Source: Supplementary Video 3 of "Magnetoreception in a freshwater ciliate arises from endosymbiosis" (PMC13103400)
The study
The authors collect sediment from freshwater sites in France, chiefly the Dordogne River, use magnets to concentrate swimming microorganisms that respond to a magnetic field, and examine a north-seeking single-celled ciliate with light, electron and X-ray microscopy and sequencing. In fixed cells the ciliate is rod-shaped, about 27 µm long and 11 µm wide, covered with many short cilia, with contrasted granules at the front end and, often, greenish to brownish inclusions in the cytoplasm.

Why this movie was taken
It is part of the basic description of the living organism and how it tolerates handling. Cells were usually watched in a hanging drop; here one cell is placed between a slide and a coverslip. It is a single-panel colour light microscope movie with no stain or fluorescent marker; colours are those of the cell and the illumination. No treatment other than the mounting is stated. No scale bar or clock is visible in the two frames supplied, and the frame interval and total time are not stated.

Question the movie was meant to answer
How do the cell's shape, contents and movement behave over time when it is mounted between slide and coverslip?

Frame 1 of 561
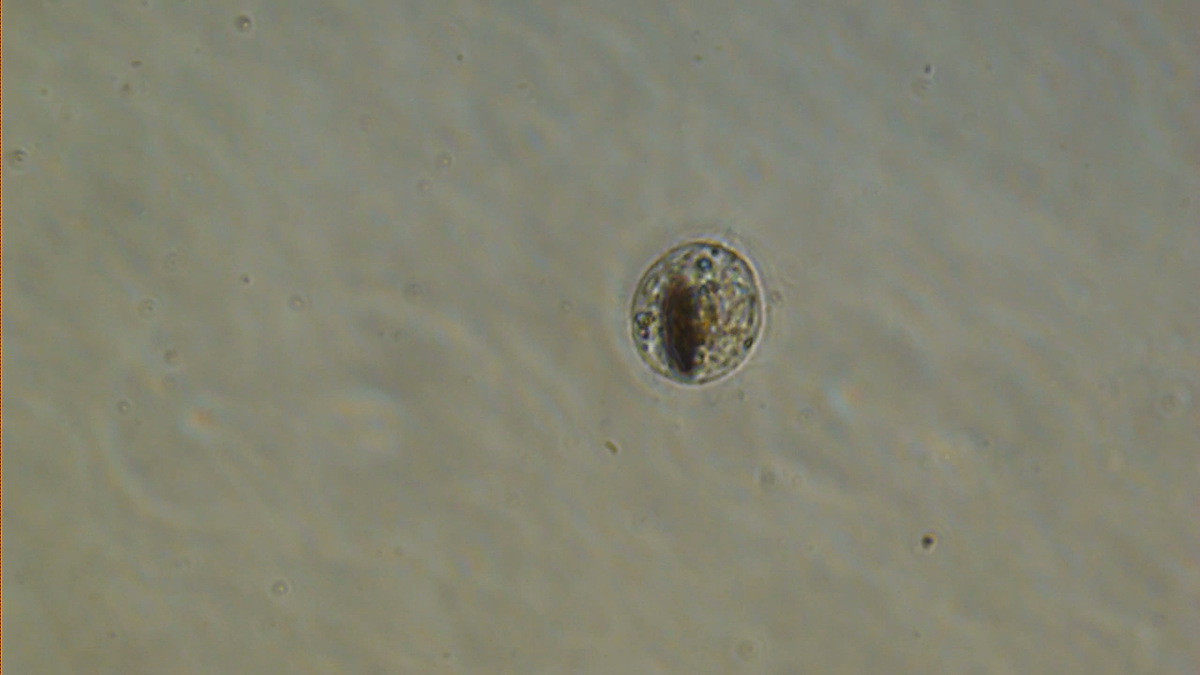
The subject is a single free-living ciliate, a predatory or grazing cell whose cortex normally holds it as a rod and carries rows of short beating cilia that drive swimming. This population also swims north along a magnetic field, so the cell must carry some magnetic material, although bright-field light alone cannot show where it is. In ciliates generally, food is enclosed in vacuoles in the cytoplasm, and freshwater species pump out incoming water with a contractile vacuole. The movie tests whether this organisation survives in the thin film between slide and coverslip, where compression, and probably changing oxygen, could disturb it.

The cell is already far from the rod seen after fixation: its outline is almost circular. It has probably rounded up or been flattened as the cortex lost its hold on shape, though an end-on view could contribute. The surface still looks continuous, with a sharp, smooth border enclosing the contents and only faint fringing outside it that may be cilia. Inside, a long, dense pigmented mass lies off-centre among many refractile granules and small vesicles; it could be ingested algae or other stored material. The contrasted granules of the front end cannot be confidently placed, so polarity is unclear. One frame cannot tell whether the cilia beat or the cell moves.

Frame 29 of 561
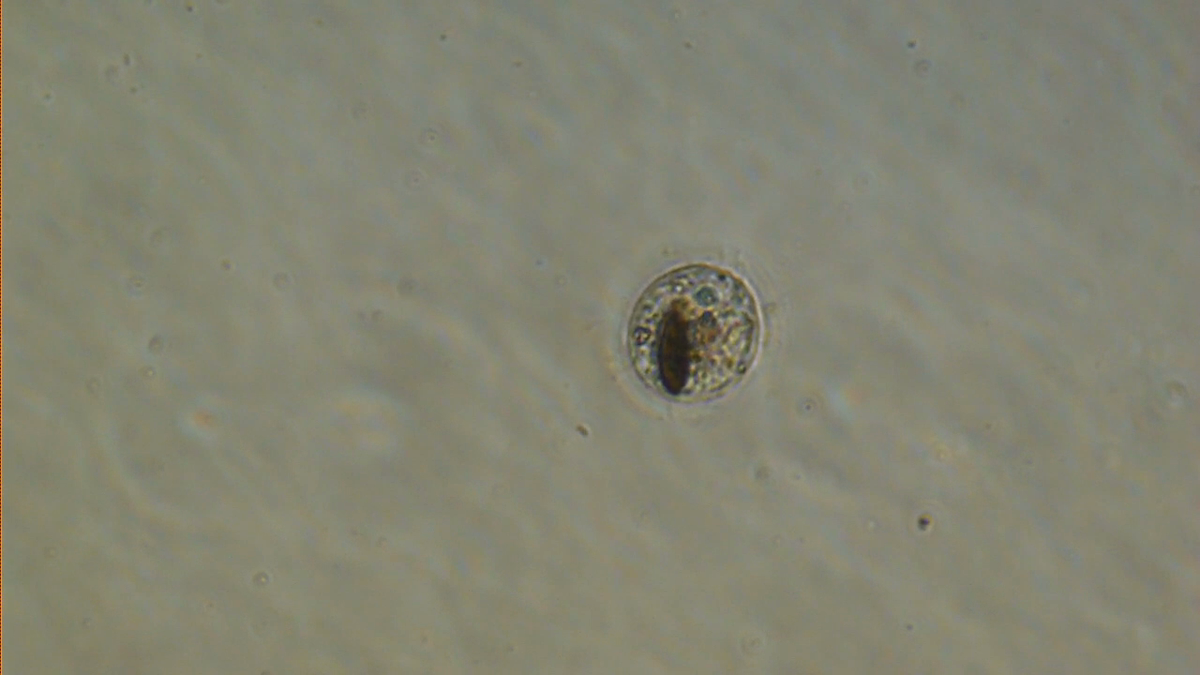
The ciliate is intact but barely swimming, and it stays rounded, only slightly oval. It drifts slowly about a seventh of its own width while nearby particles drift in other directions, so stage movement alone cannot explain this. Particles several cell widths away drift as far as those close by, so a current already runs through the film; weak ciliary beating probably moves the cell within it. A fine fringe persists outside the border, consistent with cilia, though no beat can be followed.

The whole cell turns slightly in the plane: granules on both flanks and at the rear, the spindle and the border region all swing in one sense by a little under ten degrees. In addition, the round vesicle and a neighbouring dense body move inward from one margin, which simple turning does not explain. The cell is probably also rolling slightly, or its cytoplasm is rearranging. The vesicle looks larger and could be a filling vacuole, but changed focus could do this. The pigmented mass now shows a crisp spindle outline, favouring a swallowed algal cell, possibly a diatom, over diffuse stored material.

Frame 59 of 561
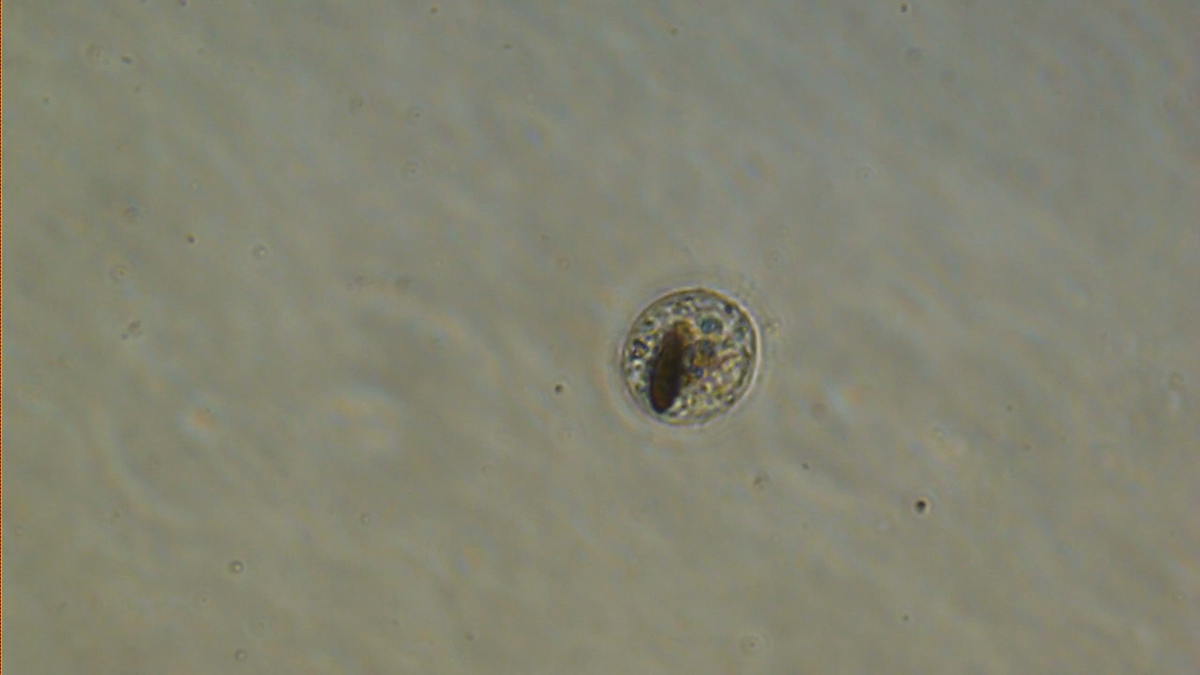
The ciliate is still creeping rather than swimming: it drifts steadily by about a fifth of its diameter while a small particle beside it travels farther in roughly the opposite direction. Particles three or more cell widths away drift the same general way and as fast, which is farther than weak cilia should push water, so most of this opposing motion is probably a current through the film. The cell moves against that current, so the flow is not carrying it. No ciliary beat can be resolved.

The contents turn again, by roughly ten degrees in the same sense as before. The spindle-shaped inclusion tilts, and the round vesicle and a side granule shift with it. This looks mainly like slow in-plane turning, probably of the whole cell, though the smooth margin offers too few marks to exclude the cytoplasm turning beneath the cortex.

The vesicle neither swells nor collapses appreciably, so a rapidly cycling contractile vacuole finds no support here. The spindle keeps its outline, suggesting a stiff body, and the cell border remains closed and rounded with no leakage, so the cell is tolerating the mount so far without regaining its rod shape.

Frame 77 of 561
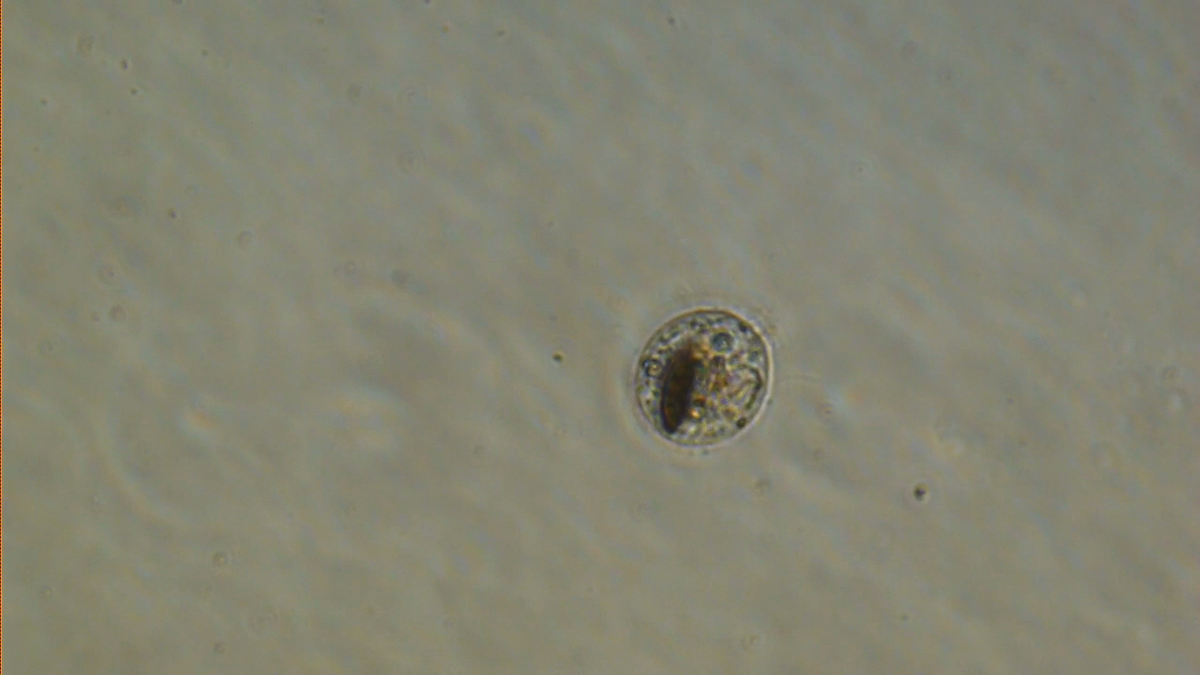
The ciliate keeps creeping, a little faster late in the interval, and covers about a sixth of its diameter against the drift of the surrounding water. Particles on both sides, near and several cell widths away, move roughly the opposite way by unequal distances. A current through the film accounts for most of that; because the cell goes upstream, weak ciliary propulsion remains the plausible drive.

The earlier in-plane turn has almost stopped: the spindle inclusion and the round vesicle hold nearly the same angle and position within the cell. Between them and the far margin, however, the central dense body fades while an angular outline and bright granules appear. Because outside particles also change sharpness, this is probably a shift in focal depth, perhaps with slight rolling, rather than new organelles forming. The spindle now looks mottled inside, which fits plastids in an ingested alga.

A single fine thread becomes visible on one flank. Its base stays on the cell margin as the cell moves, and its free part swings slowly over about ten frames, so it is probably a long cilium bending slowly, not loose debris; one swing does not show a regular beat. The cortex stays closed and rounded, and the vesicle has not discharged.

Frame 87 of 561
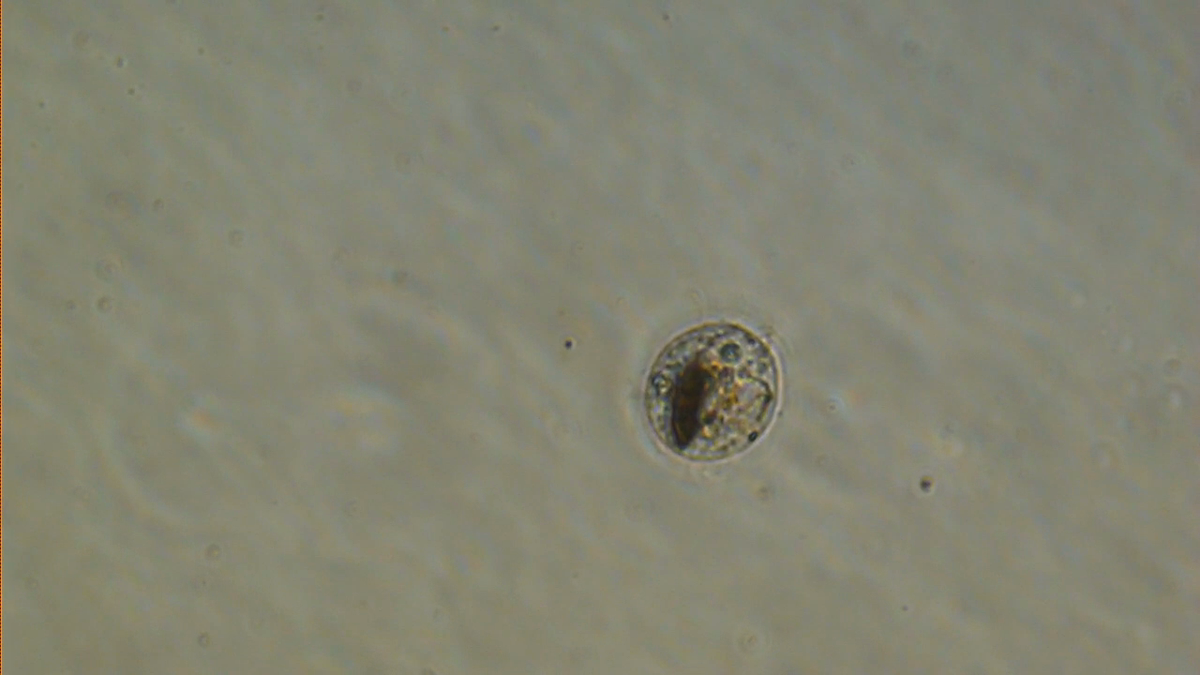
The ciliate is creeping upstream, probably through slow or poorly coordinated ciliary beating. It moves steadily by about an eighth of its diameter with almost no turning: the spindle inclusion, round vesicle and dense granule near the margin keep their relative places. A particle about one body-width away on one flank runs backward, and a faint body ahead is nudged forward. However, particles three to four body-widths away also drift about as far as the cell advances, so the backward motion is mostly a current through the film and is not by itself evidence of ciliary pumping. What argues for active movement is that the cell advances against this current, past specks that rest on the glass. A steady outside pull on the cell, for instance on its magnetic material, is not excluded.

Fine curved hairs now show more clearly at the trailing margin, as expected for cilia, but no beat can be followed. Focus has shifted again, so sharper granules need not mean reorganisation. The thread on the flank fades from view. The cortex stays closed and rounded, and the vesicle keeps its size.

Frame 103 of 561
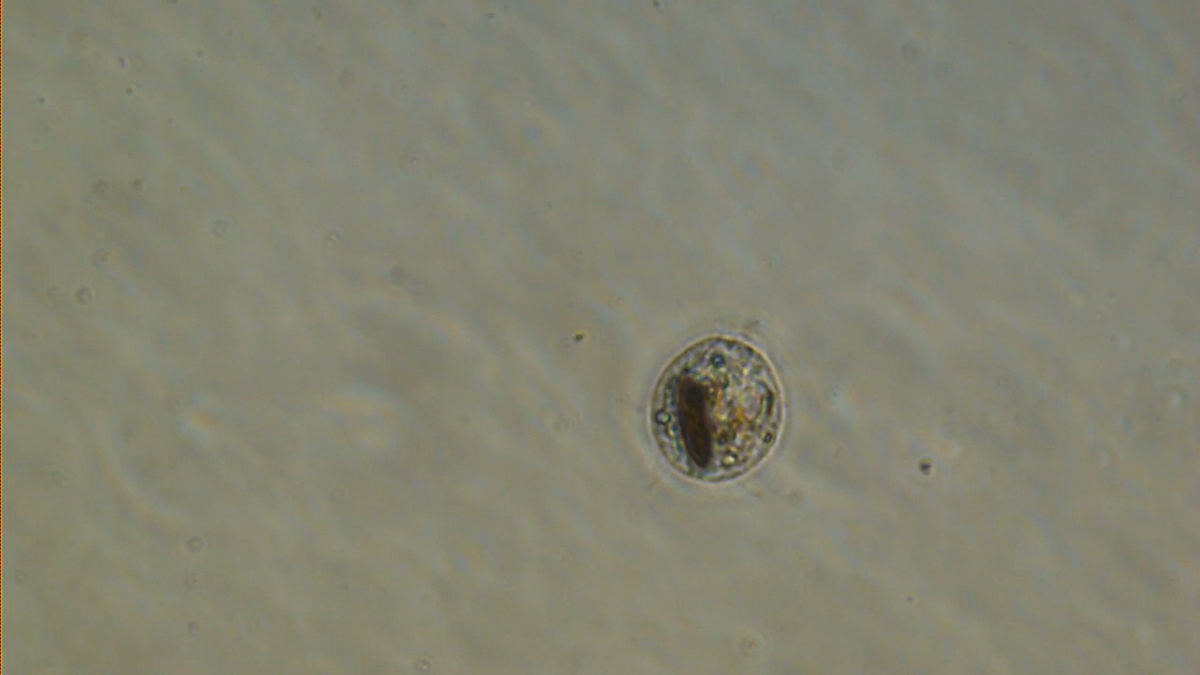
The ciliate now swings back as it creeps. The spindle, the round vesicle and granules on opposite margins all rotate in the same sense by about twenty degrees, and the slightly oval outline turns with them. The sense is opposite to the earlier slow turns and about equal to their sum, so the cell is rocking rather than spinning steadily. Cilia pushing unevenly around the body could do this, as could shear in the film. Because the outline turns too, the whole cell is rotating, rather than cytoplasm streaming beneath a still cortex, the ambiguity left by the earlier turn.

Meanwhile the cell advances by about an eighth of its diameter. Flanking particles still move backward with the current, and the faint body ahead is swept sideways in the direction the leading surface is turning, as expected if the cell drags water around itself. Fine hairs now show at the leading margin too, consistent with cilia around the body, but no beat can be followed.

The round vesicle appears smaller; because a marginal granule also changes from dark to ring-like, altered focus or slight rolling is likelier than demonstrated contraction. The cortex remains closed, and the rod shape has not returned.

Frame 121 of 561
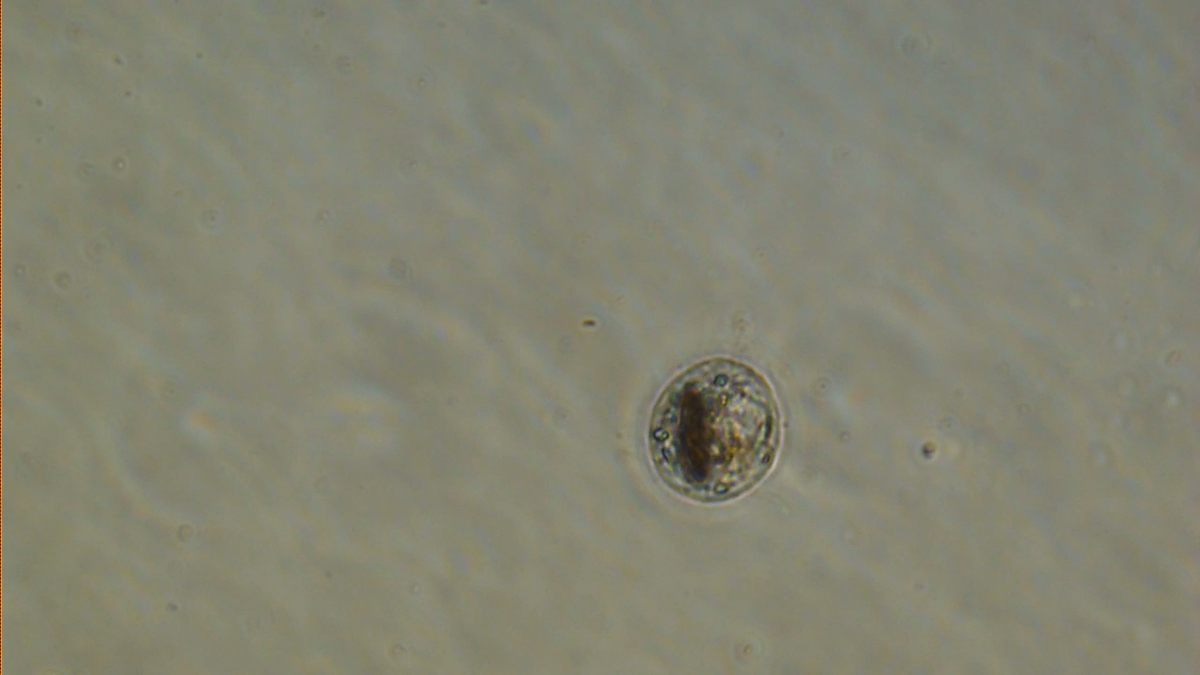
The ciliate keeps moving through the water rather than with it, and its turning has almost died out. It advances steadily by about a seventh of its diameter, while particles on both flanks go backward nearly as far. Particles four cell widths away drift at least as fast, so this is mainly the current in the film, not a return flow made by the cell. Close to the cell the body does shape the flow: one flanking particle is drawn in behind it, and a faint body ahead is pushed slightly forward. Ciliary beating is still the likeliest drive for the upstream creep, but a cell pulled by an outside force would displace nearby water similarly.

Late in the interval the spindle straightens slightly and loses its crisp edge beneath bright granules, and a granule near the leading margin moves outward while those at the sides barely shift. Slight rolling or local cytoplasmic movement, combined with changed focus, probably explains this; the spindle need not be breaking down. Faint material stays behind the trailing margin, unidentified. The cortex remains closed and rounded.

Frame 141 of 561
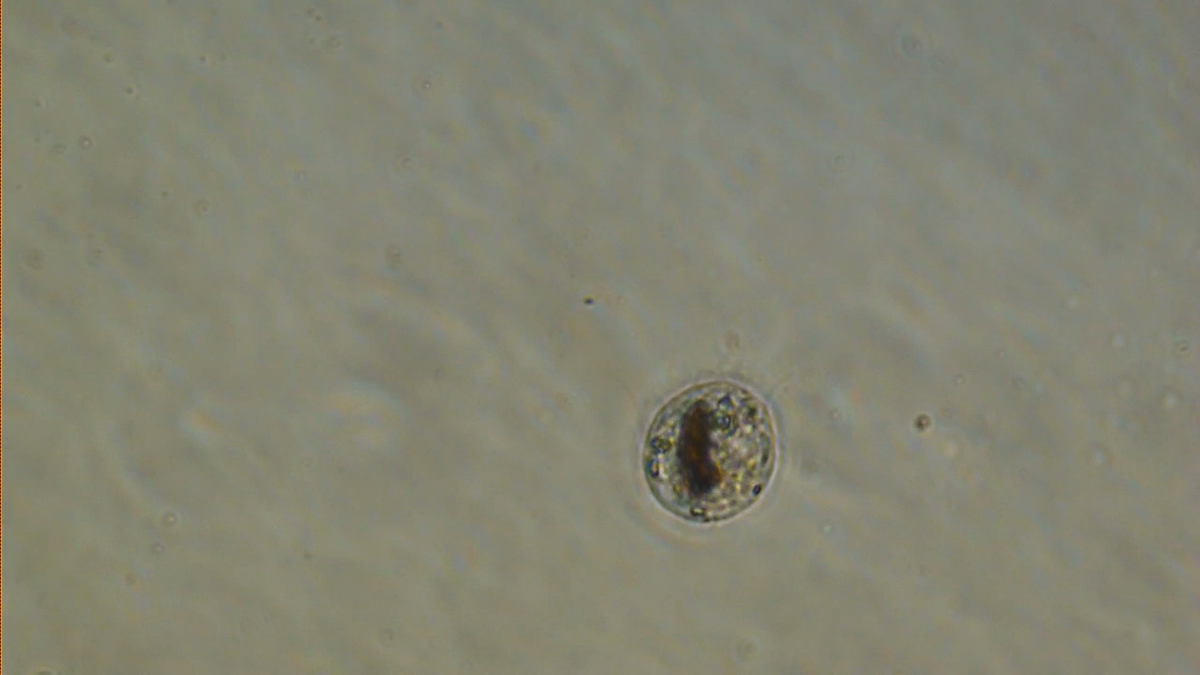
The ciliate turns again as it creeps, so the pause in rotation was brief. Granules at the trailing, leading and both side margins all circle the same way by roughly ten degrees or slightly more. This reverses the last large turn, so the whole cell is still rocking to and fro, under uneven ciliary drive or shear. It also advances about a sixth of its diameter against the current, while particles on both flanks go backward about as far. The faint material behind follows it, so it is either tethered to the surface or drawn along in the wake.

The pigmented spindle does not share this turn. It shifts toward the cell's middle and, late in the interval, shows a bent outline. Just before, a separate amber body lies against its leading end, and the two then merge in outline, so the bend may be overlap of two inclusions rather than bending of the spindle. Rounded bodies also come into view beside it. Slight rolling that brings different layers of the cell into line would explain all of this; cytoplasmic movement is also possible.

Hair-like projections remain at the trailing margin, and the cortex stays closed and rounded.

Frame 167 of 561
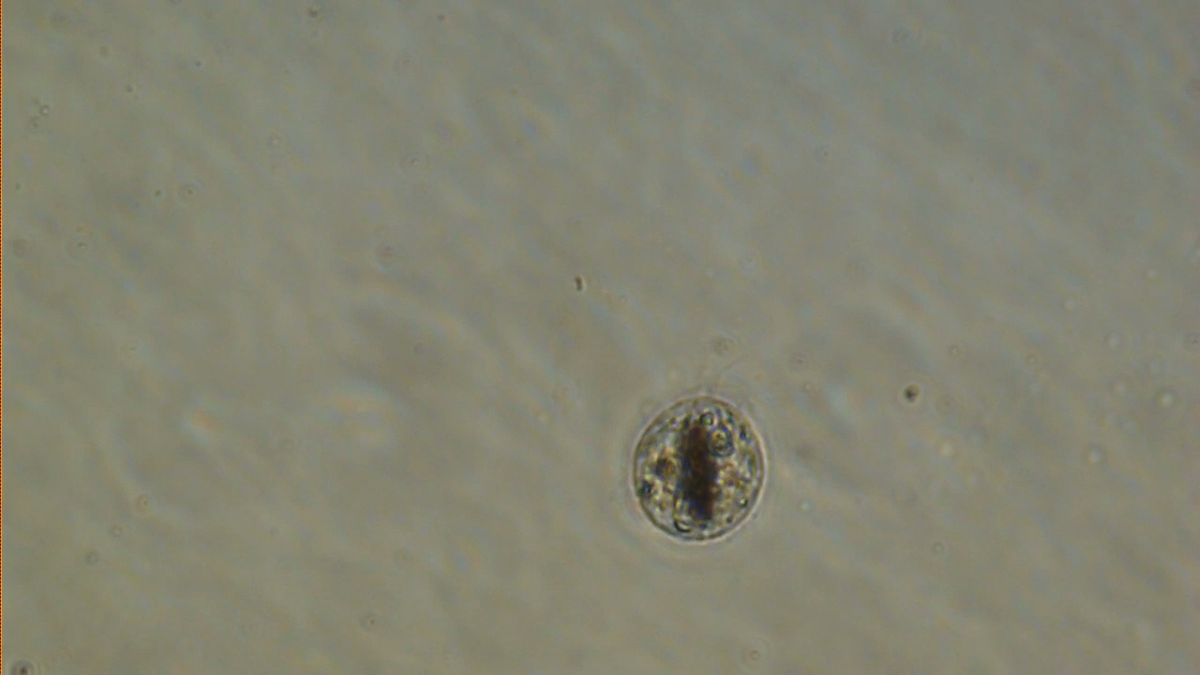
The ciliate is probably rolling about an axis near its direction of travel as it creeps, a motion common in ciliates whose cilia beat obliquely. Early in the interval the spindle inclusion slides to the midline, a granule cluster moves inward from one flank, and the round vesicle shifts the same way, while the dark granule on the opposite flank fades; then the contents hold still. The spindle looks straight again, so its bent look was probably overlap or viewing angle, and a stiff alga is plausible once more.

The cell advances by about a seventh of its diameter while flanking particles run backward unequally. Cell and free particles share a sideways shift, but specks resting on the glass do not, so this is the current carrying them sideways rather than movement of the mount. The faint material behind falls farther back, which argues against tight tethering.

The vesicle now shows a ring around an inner body, fitting a food vacuole better than an empty contractile vacuole. The cortex stays closed and rounded.

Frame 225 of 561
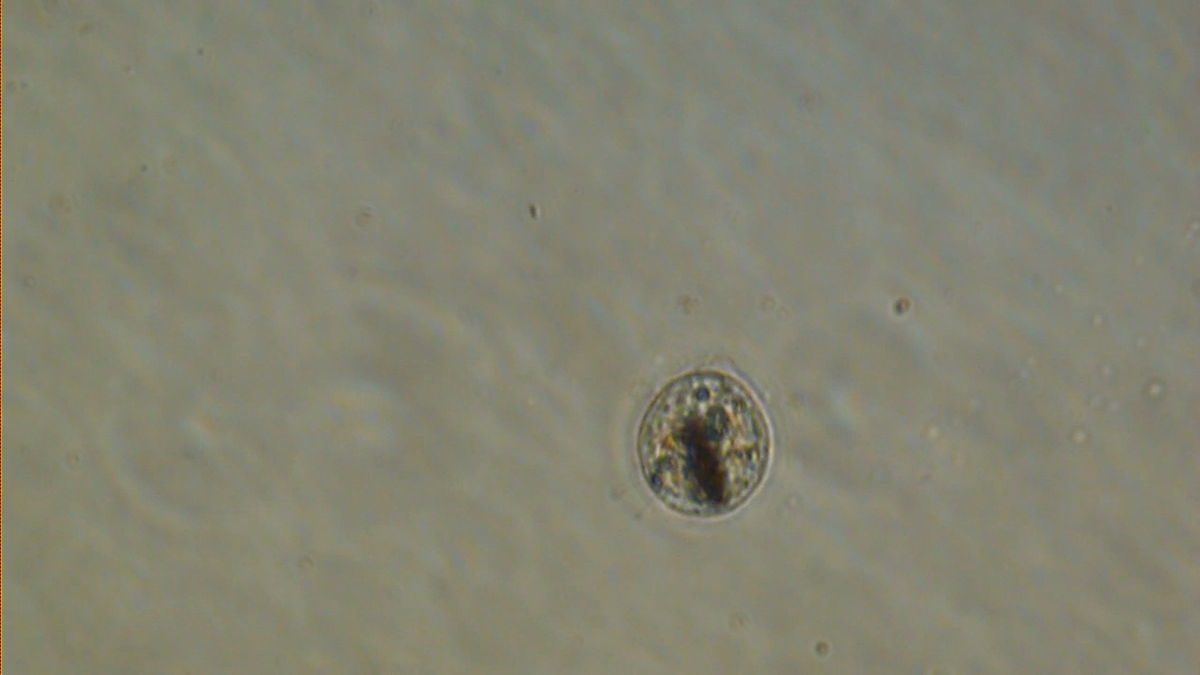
The ciliate stops creeping early in this interval and stays parked. It then seems to be carried backward by about a fifth of its diameter, but specks resting on the glass shift nearly as far in the same direction, so most of this is drift of the mount. Flanking particles go two to three times farther the same way, and particles several cell widths off also keep drifting, so the current in the film continues past a cell that no longer advances against it. Either its ciliary drive has become too weak or the glass has begun to hold it; nothing here separates these.

The spindle, both rounded vesicles near the rear and the dark flank granule shift gradually in one rotational sense, by about ten to twelve degrees, so the whole cell still turns slowly. The spindle also looks shorter and its rear end fades, probably because the cell is tilting in depth; digestion or breakage is not shown. The larger vesicle's ring blurs without clear emptying. The cortex stays closed and rounded, with no return to a rod.

